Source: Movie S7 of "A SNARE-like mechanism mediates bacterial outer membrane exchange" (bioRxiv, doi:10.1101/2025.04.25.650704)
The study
The authors use quantitative and single-particle fluorescence microscopy to study how Myxococcus xanthus cells share outer membrane material, a process that needs the surface receptor TraA and its partner TraB.

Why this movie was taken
It follows individual reporter particles in cells lying side by side, with TraA imaged at the same time. Donor cells express SS-OM-PAmCherry (magenta), a photoactivatable fluorescent protein carrying a lipoprotein signal that places it in the outer membrane. Recipient cells lack native traA and express TraA-GFP (green), which can gather into foci where cells touch. Strains were mixed 1:1 on a 1.5% agar surface. Most PAmCherry was activated with a 405-nm laser for 2 s, then both colours were recorded simultaneously and shown overlaid in a single panel. Recorded at 67 Hz (15 ms per frame), played at 7 frames/s, about one tenth of real speed; 60 frames. No clock or scale bar is visible in the frames supplied.

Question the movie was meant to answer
How do the magenta particles move in touching cells, and where are their paths relative to the TraA-GFP foci?

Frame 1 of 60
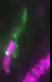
Two *Myxococcus xanthus* strains lie side by side, poised to share outer membrane. In this species, TraA on one cell is known to recognise compatible TraA on its neighbour; with TraB it promotes outer membrane exchange, probably through transient membrane fusion, so that lipids and lipoproteins cross while cytoplasmic contents stay put. TraA spreads evenly over isolated cells and gathers into foci only where both touching cells carry it [PMC6626042], so foci mark probable contacts. Here SS-OM-PAmCherry marks the donor's outer membrane as mobile lipoprotein cargo, and TraA-GFP reports where the recipient's receptors gather. Tracking the cargo will test whether it diffuses freely, slows at receptor clusters, or crosses to the other cell.

At the start, the donor's reporter fills a short rod almost continuously: after the activating pulse, too many molecules emit at once to resolve single particles. A recipient, dimly outlined by TraA-GFP, extends from alongside one half of the donor, with a modest receptor cluster just beyond the donor's pole. The strongest TraA-GFP focus lies on the donor's opposite flank; a faint TraA-GFP haze beyond it, at the field edge, suggests a second, mostly out-of-view recipient there, though part of the visible one could lie over or under the donor. The visible recipient shows no clear PAmCherry, so there is no evidence of transfer yet. Another strongly labelled donor, or group of donors, lies apart from this pair, without evident contact.

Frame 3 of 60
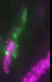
Over these 30 ms the donor's outer membrane reporter starts to break up from a nearly even fill into a patchier pattern, most clearly in the half beyond the strong TraA-GFP focus. Some PAmCherry molecules have probably bleached or gone dark, while others shift within the membrane. A lipoprotein diffusing in an outer membrane would probably move only about a tenth of a micrometre or so in this time, so motion alone is unlikely to explain the thinning. The separate donors also change in texture, as expected if this does not depend on contact with the recipient.

The TraA-GFP foci hold their positions, so the receptor clusters act as fixed landmarks on this timescale. A faint reporter-like haze appears at the donor's pole, first just past its end and one frame later on the flank facing away from the recipient. It could be a few molecules at the membrane edge, but it is too weak and too close to compression noise to count as transfer, and it does not lie at the modest cluster.

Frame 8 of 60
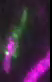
The donor's outer membrane reporter splits into two compact groups in the half beside the recipient, then appears dense again in the last of these 75 ms. For three frames PAmCherry forms one spot at the donor's pole, leaning toward the recipient, and another between the two TraA-GFP foci, with a dim gap between them. Fewer emitters and diffusing lipoproteins could produce such groups; neither lies on a receptor focus. The last two of those frames are almost identical, so how long the groups really held their places is uncertain.

In the last frame signal refills the contact half and rises there by more than two fifths, while the opposite half stays level. The separate donors and even the bare agar brighten by roughly a fifth at the same moment, so a video refresh accounts for much of the jump. The imbalance between the donor's halves survives it and is probably real, but the brightest signal lies between the foci rather than on one, which gives no support for capture by TraA. Faint reporter also reaches past the donor's former edge toward the modest cluster and over the recipient's flank; blur between overlapping cells could look the same, so transfer remains unproven. The TraA-GFP foci stay in place, consistent with receptor clusters far less mobile than their cargo.

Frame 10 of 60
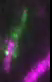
The donor's outer membrane reporter keeps its layout over these 30 ms while the picture dims. PAmCherry falls by about a seventh in the half beside the recipient, most clearly in the patch just poleward of the strong TraA-GFP focus, and by about a tenth in the opposite half. The separate donors and the bare agar dim slightly too. In the study's movie of bidirectional transfer, brightness also jumps at a video refresh and then sinks, so part of this decline is probably the video settling after frame 8 rather than a steady thinning toward single molecules. The somewhat larger loss in the contact half may still include bleaching, blinking or diffusion. No cluster visibly travels, and losing signal beside the strong focus while that focus stays put gives no support for stable cargo capture there.

TraA-GFP remains concentrated at the modest focus and at the recipient's end lying against the donor's flank. Both are plausible contact sites, but the donor's brightest reporter coincides with neither. A faint reporter-like speck at the recipient's far tip and another off the donor's opposite flank appear in the last frame; noise or compression could explain both, so neither shows transfer.

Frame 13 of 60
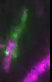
A discrete reporter signal now appears away from the dense donor membrane. PAmCherry emerges at the field edge, off the donor's flank and slightly poleward of the strong TraA-GFP focus, and stays there for three consecutive frames, about 45 ms. It could be one or a few lipoproteins in an otherwise unseen neighbouring cell, perhaps the one carrying that focus, since faint TraA-GFP lies there too. No path links it to the donor, so it may equally be a molecule that has just switched on in another donor, or material on the agar.

The strong focus itself loses some of its mixed PAmCherry and TraA-GFP appearance within one frame, becoming more purely TraA-GFP. Cargo there may have bleached or moved off, but the change is as abrupt as a colour update in the compressed video, so it tests capture poorly. The donor keeps its brightest reporter between the foci.

The faint speck at the recipient's far tip persists for two more frames before weakening now, but its identity remains uncertain.

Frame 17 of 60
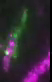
The donor's outer membrane reporter is separating into smaller groups of molecules, and one signal now lies at the pole contact. PAmCherry appears abruptly just past the donor's bright end, beside the modest TraA-GFP focus but not on it, and stays in place for two frames. It has no visible path from the donor, and crossing that gap in 15 ms would be too fast for typical lipoprotein diffusion. A molecule has probably switched on there, either in a dim extension of the donor's pole or already in a neighbour's membrane; compression noise is also possible.

Within the donor, reporter gathers into a compact patch near the pole and a weaker one reaching toward the strong focus. That focus alternates between purer TraA-GFP and a mixed appearance from frame to frame, so its colour says nothing either way about capture. The isolated signal at the field edge weakens but stays visible, as expected if some of its molecules have bleached or are blinking.

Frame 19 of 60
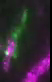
The donor's outer membrane reporter redistributes between the two TraA-GFP foci, without showing a path into the recipient. The PAmCherry signal beside the modest focus is gone within one 15 ms frame and leaves no track. A molecule switching off would explain this better than passage into the neighbour, although compression noise remains possible.

The compact patch near the donor's pole survives one more frame, then gives way to a narrow spot on the recipient-facing side, while reporter brightens along the donor's edge next to the strong focus. These sites are several times farther apart than a lipoprotein would typically diffuse in 15 ms, so different molecules probably dominate the signal at each. Some cargo now lies next to the strong receptor cluster, but a single frame cannot show that it slows or binds there.

The donor's far half becomes grainier, with a small spot, consistent with fewer emitters. Both TraA-GFP foci remain in place.

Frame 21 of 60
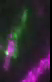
Donor outer membrane reporter shows up again at the pole contact. In the latest 15 ms frame, PAmCherry appears just past the donor's bright end, beside the modest TraA-GFP focus and close to where the signal seen at frame 17 vanished. A second appearance there makes random noise a little less likely. It fits a molecule blinking back on, or a new one lighting up, in a dim extension of the donor's pole or in a neighbour's membrane. No track joins it to the donor, so transfer is still unproven. The modest focus sharpens in the same frame, so a compression update may exaggerate both changes; receptor recruitment cannot be inferred.

Inside the donor, the reporter beside the strong focus persists for one frame, then weakens as the signal becomes broader and more central. Brief residence followed by diffusion, or bleaching, would explain this without lasting capture. The far half loses its small spot and smooths, so that spot was not a stable cluster.

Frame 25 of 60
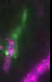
The donor's outer membrane reporter resolves into two groups over these 60 ms, neither on a TraA-GFP focus. PAmCherry lingers near the donor's pole, just short of the modest focus. A second patch forms in the last two frames, level with the strong focus but toward the recipient-facing side, with a dimmer stretch between the two. Lipoproteins diffusing within the donor, thinned by bleaching and blinking, could produce this. The separate donors brighten locally in the same two frames with no visible TraA-GFP contact, so such patches need not reflect receptor capture; compression may sharpen both.

The pole-contact signal disappears within one frame, leaving faint reporter at the donor's edge and no track into the recipient. PAmCherry also returns at the field edge, near its earlier site, for two frames. A blinking molecule fits best, though another molecule in an unseen neighbour or on the agar is also possible. The TraA-GFP foci stay fixed.

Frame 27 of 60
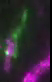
The donor's two reporter groups last one more frame, then merge into a more even signal, so neither was a stable outer membrane domain. In between, PAmCherry from the group level with the strong TraA-GFP focus reaches toward that focus, which then looks more mixed. Lipoproteins may have diffused up beside the receptor cluster, but the focus has flickered this way before and the smoothing is probably sharpened by compression, so this is proximity, not capture.

At the donor's pole, reporter now extends past the previous bright end, on the side away from the recipient and its modest focus. Repeated signals around this pole favour a dim extension of the donor's own membrane, though an unseen neighbour remains possible. The recipient still shows no clear PAmCherry.

In the separate donors, one bright patch is replaced by another within 15 ms, probably too quickly for diffusion alone, so blinking, bleaching and compression contribute. The field-edge signal weakens again, and the TraA-GFP foci stay put.

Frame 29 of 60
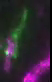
The donor's outer membrane reporter stays mostly unchanged between the two TraA-GFP foci over these 30 ms, with small shifts at the two contacts. A compact PAmCherry spot separates from the fill just recipient-ward of the strong focus and persists for two frames. It could be one or a few lipoproteins diffusing slowly there, but two nearly identical compressed frames cannot distinguish slowing from chance or show binding to TraA.

At the donor's pole, the reporter that leaned away from the recipient gives way in the last frame to a narrower, fainter streak, nearly in line with the donor and reaching alongside the modest focus without touching it. Different molecules lighting up along a dim polar extension would explain this, which modestly strengthens that reading over a separate neighbour. The recipient's body still shows no clear PAmCherry, and the receptor foci hold position. The field-edge signal does not return.

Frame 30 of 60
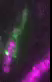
The donor's outer membrane reporter appears to jump within one 15 ms frame, but little of this can be real movement. PAmCherry strengthens in a compact patch near the contact pole, just beyond the strong TraA-GFP focus, and at the opposite pole, sites too far apart for lipoproteins to have diffused between. The separate donors and the bare agar brighten by about a quarter simultaneously, exactly 22 frames after the similar jump at frame 8, and the study's movie of bidirectional transfer jumps at the same spacing. A regular video refresh therefore explains much of it, with blinking perhaps adding to it; fresh activation is not needed.

The refresh also shows that earlier dimming exaggerated bleaching. The donor's opposite half regains nearly the signal it had at frame 8, and the separate donors come within a tenth of theirs, so most of these molecules had not been lost. The donor carries cargo along both halves almost equally, with its brightest patch still between the two receptor foci. The compact spot beside the strong focus is gone, so lasting capture there gains no support, and the streak past the pole has vanished, leaving the polar extension less secure. The recipient looks paler near the modest focus, but the background shift makes this poor evidence of transfer. Both TraA-GFP foci keep their positions, although the modest one dims.

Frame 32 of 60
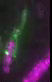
The donor's outer membrane reporter keeps its layout over these 30 ms while the whole picture dims, so little change in the cargo can be inferred. PAmCherry weakens in the patch near the contact pole and at the opposite pole, but both sites remain labelled, as does the patch just past the strong TraA-GFP focus. The donor's two halves, the separate donors and the bare agar all lose about a tenth of their signal. A loss shared with agar that holds no reporter points to the video settling after the jump at frame 30; bleaching and blinking may add to it, but need not dominate, and nothing suggests export to the recipient.

The modest TraA-GFP focus sharpens again without moving, so its dimming at frame 30 was probably not receptor loss. Just beyond it, the recipient's pale haze condenses into a small spot in the last frame. The spot's mixed colour and single-frame appearance make it weak evidence of cargo in the recipient. No reporter track bridges the gap from the donor.

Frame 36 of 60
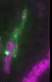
A reporter signal now appears on the recipient itself, the best candidate yet for cargo outside the donor. In the first 15 ms of the interval a small speck shows up abruptly on the recipient's far part, well away from both TraA-GFP foci, and stays for four frames, shifting by less than half a cell width toward the far tip. PAmCherry there rises several times more than the usual flicker along this stretch, while TraA-GFP hardly changes, so receptor gathering does not explain it. A transferred particle on a recipient looks much like this in the study's movie of serial transfer. A molecule that crossed earlier could have switched on here, since the distance from the donor rules out diffusion within 15 ms; one that never came from this donor is also possible. Compression can carry a speck forward, and no path links it to the donor or a focus.

In the donor, the patch near the contact pole stays bright for two frames, then fades in place, leaving a dimmer, smoother fill. The separate donors also lose short-lived bright spots, so bleaching, blinking and video settling are likelier than export. The pale spot beyond the modest focus disperses at once, weakening it as evidence of cargo. In the last frame a faint speck appears where the recipient borders the donor, too brief to interpret.

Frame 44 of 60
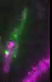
The donor's outer membrane reporter now gives its clearest particle-like signal, inside the donor rather than across the contact. A compact PAmCherry spot emerges near the contact pole after about 75 ms and stays nearly in place to the end of the interval, brightening as the surrounding fill thins. It lies just short of the modest TraA-GFP focus. One or a few lipoproteins diffusing slowly there would explain the persistence; the brightening suggests molecules switching on or gathering, though compression may exaggerate it. A second spot joins it abruptly in the last frame, toward the strong focus.

Halfway through, reporter touches the strong focus, then one frame later forms a short band across the donor to the recipient's end, and is gone in the next. That step is too long for typical lipoprotein diffusion, so different molecules are likelier than one released from TraA, and no signal is seen to enter the recipient.

The recipient's distant speck stays for three more frames, about 0.1 s in all, then weakens. Pale signals follow at the far tip, back near the original site, and between the two in successive visible frames. One lipoprotein wandering along the recipient's far part is possible, but jumps of about a cell width in 15-30 ms make several blinking molecules or compression likelier, and TraA-GFP brightens slightly with most of them. Both receptor foci stay fixed.

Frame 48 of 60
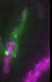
The donor's most particle-like cargo signal ends within one 15 ms frame. The compact PAmCherry spot near the contact pole gives way to a dimmer fill, as expected if its molecules bleached or blinked off together or if it was only a few molecules. The second spot, which had just joined it, probably continues as a compact patch a little closer to the strong TraA-GFP focus. That short step is more compatible with lipoprotein diffusion, although another molecule lighting up is equally possible.

The patch stays beside the focus for four frames, then elongates along the donor. It lingers next to the receptors rather than on them, and the focus itself looks less mixed, so this is proximity without evidence of capture.

At the recipient's end against the donor's flank, TraA-GFP alternates between compact and elongated in successive frames, too regularly for receptor clustering and probably a compression effect. A speck beside the modest focus lasts one frame; transfer remains unproven.

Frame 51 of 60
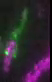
The donor's most compact cargo signal now lies right against the strong TraA-GFP focus. Within one 15 ms frame the elongated PAmCherry patch gives way to a smaller spot at the focus's poleward edge, which then holds for three frames. The step is a fraction of a cell width, so a few lipoproteins could have diffused there, although a different molecule switching on fits as well. This is the closest approach that persists, but it does not show binding: the separate donors change texture in the same frame and the picture then barely updates, so compression probably exaggerates both the jump and the stillness.

A pale, mixed signal also replaces purer TraA-GFP where the recipient's end borders the donor. It may include cargo at the contact, but overlap of the two membranes could look the same, and no track crosses. TraA-GFP at that end stays compact instead of alternating, and the foci remain fixed.

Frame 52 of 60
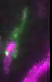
The donor's outer membrane reporter still fills the membrane between the two TraA-GFP foci, and the compact spot against the strong focus no longer stands apart. PAmCherry there now forms a broad bright stretch from the focus toward the contact pole, over two fifths brighter within one frame. Lipoproteins could not typically spread that far in 15 ms. The separate donors brighten by more than a third and the bare agar by a quarter, again 22 frames after the last such jump, so a regular video refresh probably explains most of the change, with blinking adding to it. The spot's three-frame hold at the focus is therefore weaker evidence of slowed cargo than it seemed.

The donor's opposite half is the exception: it does not brighten with the rest, and holds about a fifth less reporter than at the previous refresh, while the separate donors hold about as much as then. Its loss is therefore probably more than video settling, perhaps local bleaching or a membrane tilting out of focus; the contact half is correspondingly richer, without any cargo seen moving between them.

The strong focus looks more mixed, as expected if reporter overlaps the receptors, but it has flickered this way before. The pale signal at the recipient's end largely gives way to TraA-GFP, so it gains no support as transferred cargo. Both receptor foci stay in place.

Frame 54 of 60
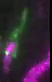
The donor's outer membrane reporter holds its level beside the strong TraA-GFP focus over these 30 ms but fades toward the contact pole. PAmCherry in the patch nearest that pole drops by about a fifth, while the stretch running from the focus's edge barely changes and the opposite half stays weakly labelled. The separate donors fade by about an eighth and lose local bright spots, and the agar also dims, with no visible recipient contact there. As after frame 30, the video is settling, so bleaching and blinking cannot be read from the overall loss.

Because the stretch beside the strong focus outlasts the frame 52 refresh undiminished, some cargo probably is there. However, it merges with the rest of the donor's fill, so no particle can be seen to slow or bind, and the focus's less mixed look is within its usual flicker.

TraA-GFP along the recipient's bordering end becomes smoother, and the recipient's far part loses some of its pale tint; neither shows cargo arriving. Both receptor foci stay fixed.

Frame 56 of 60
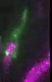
The donor's opposite half loses reporter faster than anything else in view. Over these 30 ms PAmCherry there falls by nearly a third and its far end almost disappears, while the separate donors lose only about a twentieth. That loss lies well away from the visible receptor clusters, so it needs no export through TraA; local bleaching, blinking or that end leaving focus are likelier, and two compressed steps cannot separate them.

Beside the strong TraA-GFP focus and near the contact pole, PAmCherry falls by about a sixth to a fifth in step. The broad stretch narrows to a spot just poleward of the focus, then to a weak streak down the donor's middle, leaving the brightest signal near the contact pole. Reporter still touches the focus, so the cargo there thins rather than drains, with no sign that it is held or that it moved to the pole.

The recipient's TraA-GFP spreads a little along the end bordering the donor, within its earlier flicker, while the foci stay fixed. The donor's signal reaches toward this border near the pole, but no track crosses it.

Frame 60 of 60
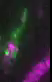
A few PAmCherry molecules may now lie on the recipient where it borders the donor, but the movie ends without a track showing that they crossed. About 30 ms into the interval, reporter appears abruptly level with the donor's bright pole and extends across the recipient's flank to a little beyond its outer edge. It holds for two frames, then gives way to a paler spot on the recipient's outer side, slightly farther down the same border. Cargo switching on after an earlier transfer fits, but so do membrane overlap, material on the agar and compression; signal beyond the cell's edge favours caution. It lies away from both TraA-GFP foci.

Reporter beside the strong focus recovers slightly, then falls in the last two frames as signal contracts into a compact patch near the pole. The opposite half stays pale and loses another quarter in the final frame. The separate donors and background change in that same frame, so a video refresh contributes alongside bleaching and blinking.

Both foci have stayed fixed throughout, while cargo came and went beside them without demonstrable capture or transfer.

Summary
*Myxococcus xanthus* cells share outer membrane when TraA on touching cells recognises compatible TraA and, with TraB, probably promotes transient membrane fusion through which lipids and lipoproteins pass. Here a donor carrying SS-OM-PAmCherry lies against a TraA-GFP recipient for about 0.9 s. At 0 s the donor's lipoprotein reporter fills its membrane almost evenly. It first splits into compact groups at 0.06–0.09 s; groups then form and dissolve, mostly in the half between the two receptor foci, as diffusing lipoproteins and blinking emitters could produce. A compact group stays near the contact pole at about 0.60–0.65 s, and another lies against the strong focus at 0.72–0.75 s. Both TraA-GFP foci keep their positions throughout. Reporter-like signals appear on the recipient's far part at 0.48–0.57 s and on its flank at 0.86–0.89 s, without tracks from the donor. Video refreshes every 22 frames (0.11, 0.44 and 0.77 s) brighten even the bare agar, and the picture dims after each; the study's bidirectional-transfer movie does the same. Much of the apparent fading is therefore not bleaching: between the refreshes at 0.11 and 0.77 s the separate donors lose only about 6%. The last frame changes abruptly too.

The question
Partly. Reporter persists or shifts slightly within the donor's contact half, often near the TraA-GFP foci but not demonstrably held there. Frames 41–44 show the most particle-like signal, staying almost still just short of the modest focus. Frames 45–51 show a patch beside the strong focus, then a spot against its edge; diffusion or different molecules lighting up could explain that sequence, and frames 49–51 are almost one repeated picture. The foci serve as fixed landmarks (frames 1–60). The best candidate for cargo on the recipient is the speck at frames 33–39, which looks like a transferred particle in the serial-transfer movie; pale signals nearby at frames 41–45 might continue it. Frames 58–60 hold a weaker candidate, reaching past the recipient's outer edge. Both lie away from the foci. The authors' caption reports two particles crossing, neither through a focus; these candidates agree with that, but I cannot match either to a crossing. No continuous path crosses a contact, so capture, slowing and transfer remain unproven in this copy. Dense labelling and compression prevent reliable tracks; the uncompressed data could do better.

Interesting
1. The donor's half beside the recipient ends up far brighter than its opposite half. The two are nearly equal at frame 30, but the contact half holds about twice the signal at frame 52 and nearly three times at frame 60. From frame 8 to 52 the opposite half loses about a quarter, while the contact half is unchanged. Contact might retain lipoproteins, but uneven illumination, focus or membrane overlap could do the same. I am fairly sure of the difference, much less of its cause. Compare half-cell intensity and diffusion in isolated donors and in donors touching recipients without TraA.

2. The receptor foci do not visibly move while the cargo signal beside them changes. In bleaching experiments TraA recovers on isolated cells but not in foci at contacts, so paired receptors probably hold each other in place, perhaps with TraB's cell-wall domain; SS-OM-GFP, on the membrane's inner leaflet, diffuses faster than TraA [PMC6626042]. I am confident about the foci's position over 0.9 s, but not about turnover within them. Longer imaging with incompatible TraA partners or TraB mutants would test anchoring.

3. Reporter recurs just past the donor's bright pole (frames 17, 21 and 27–29). It might mark a dim polar extension, a vesicle, an unseen neighbour, or an outer membrane tube such as those seen between cells of this species, although those carried lipid dye and no detectable protein exchange [PMC3721248]. Confidence is low. A uniform membrane label plus a cytoplasmic marker, with donor-only controls, would distinguish these.

